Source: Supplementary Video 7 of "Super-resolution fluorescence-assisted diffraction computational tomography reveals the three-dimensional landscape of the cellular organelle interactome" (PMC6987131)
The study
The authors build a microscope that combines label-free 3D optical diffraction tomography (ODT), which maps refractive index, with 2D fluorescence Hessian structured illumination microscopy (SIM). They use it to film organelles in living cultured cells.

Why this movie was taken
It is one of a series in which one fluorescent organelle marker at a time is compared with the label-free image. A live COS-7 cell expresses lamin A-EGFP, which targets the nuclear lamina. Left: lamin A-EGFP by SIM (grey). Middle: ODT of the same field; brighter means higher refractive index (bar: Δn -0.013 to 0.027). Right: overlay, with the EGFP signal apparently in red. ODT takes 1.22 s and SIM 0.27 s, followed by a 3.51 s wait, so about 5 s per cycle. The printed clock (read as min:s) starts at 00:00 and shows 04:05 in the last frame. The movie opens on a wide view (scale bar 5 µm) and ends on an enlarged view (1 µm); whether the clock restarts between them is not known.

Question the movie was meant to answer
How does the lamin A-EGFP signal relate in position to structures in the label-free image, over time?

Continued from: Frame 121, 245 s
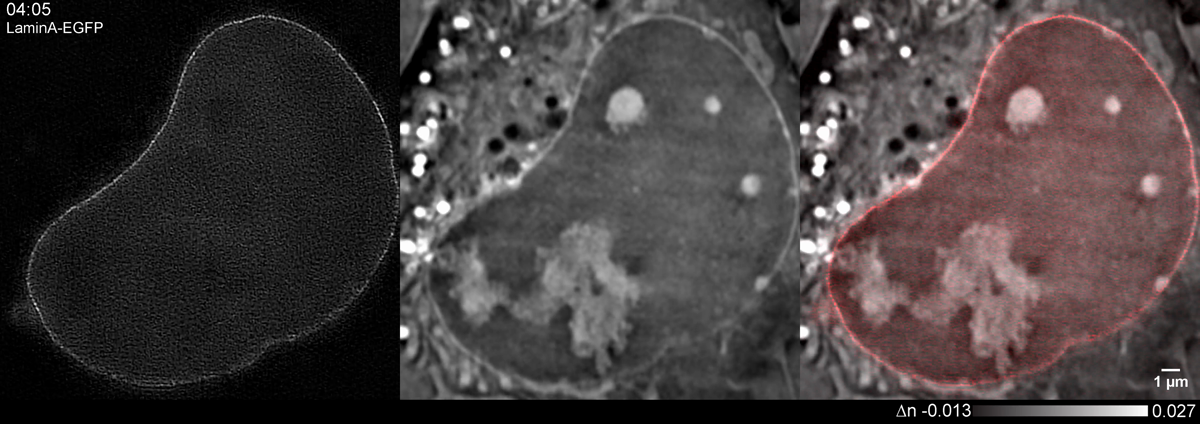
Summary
The lamina supports an interphase nucleus that turns slightly in its cell and changes local shape within seconds to minutes, while its overall form and nucleolar layout persist. Lamin A-EGFP marks a thin rim in one COS-7 nucleus. The nucleus and its nucleoli rotate together by between 4° and 5° in the plane, mostly between 00:25 and 02:15, and drift by under a micrometre; the nuclear outline keeps its area within about 1%. By the printed clock, two indentations mark its convex side at the start. The deeper one, with a small dense body at its rim, is still sharp at 00:45 and almost gone by 00:55. Its neighbour then sharpens in stages, is deepest at 03:15–03:20 and shallows by 03:25–03:40. The concave side bends more steeply from about 01:55, and its lower bend, sharpest at 03:15, relaxes at nearly the same time as the notch. Changing cytoskeletal load with elastic recoil is a likely cause, but no load is visible; rising out-of-focus EGFP suggests that some tilt or focal shift also occurs. Probable lipid droplets and vacuoles rearrange beside the nucleus throughout. The movie's second part replays the same four minutes magnified, after a still held at 00:20, so it is not an independent repeat.

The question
The movie answers the question clearly for position, but in one nucleus. Lamin A-EGFP coincides with the thin, high-index line bounding the nucleus, and the two move together through folding, release, rotation and drift. Along the clean convex side their peaks agree within about 60 nm throughout, well below the resolution of the index map. The frames at 00:00 and 03:45 show the match in the wide view, and those at 00:20 and 04:05 show it enlarged. It is partial in two places where the EGFP rim continues without a clear index line: beside the droplets, probably because of optical halos, and late in the movie between the dense body and the notch, where no droplets lie and a tilted envelope is more likely. The index line is also not lamina-specific, since envelope and attached chromatin probably contribute. Neither nucleoli nor droplets carry an EGFP rim.

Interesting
1. The second fold deepens over more than two minutes, then opens mostly within 5 to 20 s, while the lower bend on the opposite side relaxes at nearly the same time. This could mean that a shared cytoskeletal load let go. I am fairly sure of the timing, unsure of the cause. Image actin and microtubules together with full 3D nuclear shape, and inhibit myosin II or depolymerise microtubules.

2. The nucleus turns, but this fold does not turn with it: nuclear material there should be carried about a micrometre, while the fold stays within roughly half a micrometre of its place in the cytoplasm. The envelope may slide past a fixed external structure, as nuclei do around slender obstacles (PMC9376816). I am confident of the rotation, moderately of the sliding, and unsure of the structure. Label cytoskeletal fibres near the fold and bleach marks into the lamina.

3. A small dense body moves outward with the lamina as the first fold opens and stays just inside the rim. It could be chromatin or a small nucleolar body tethered to the envelope. Confidence is moderate for its association with the rim, low for its identity. Label DNA, a nucleolar protein and an inner-membrane protein.

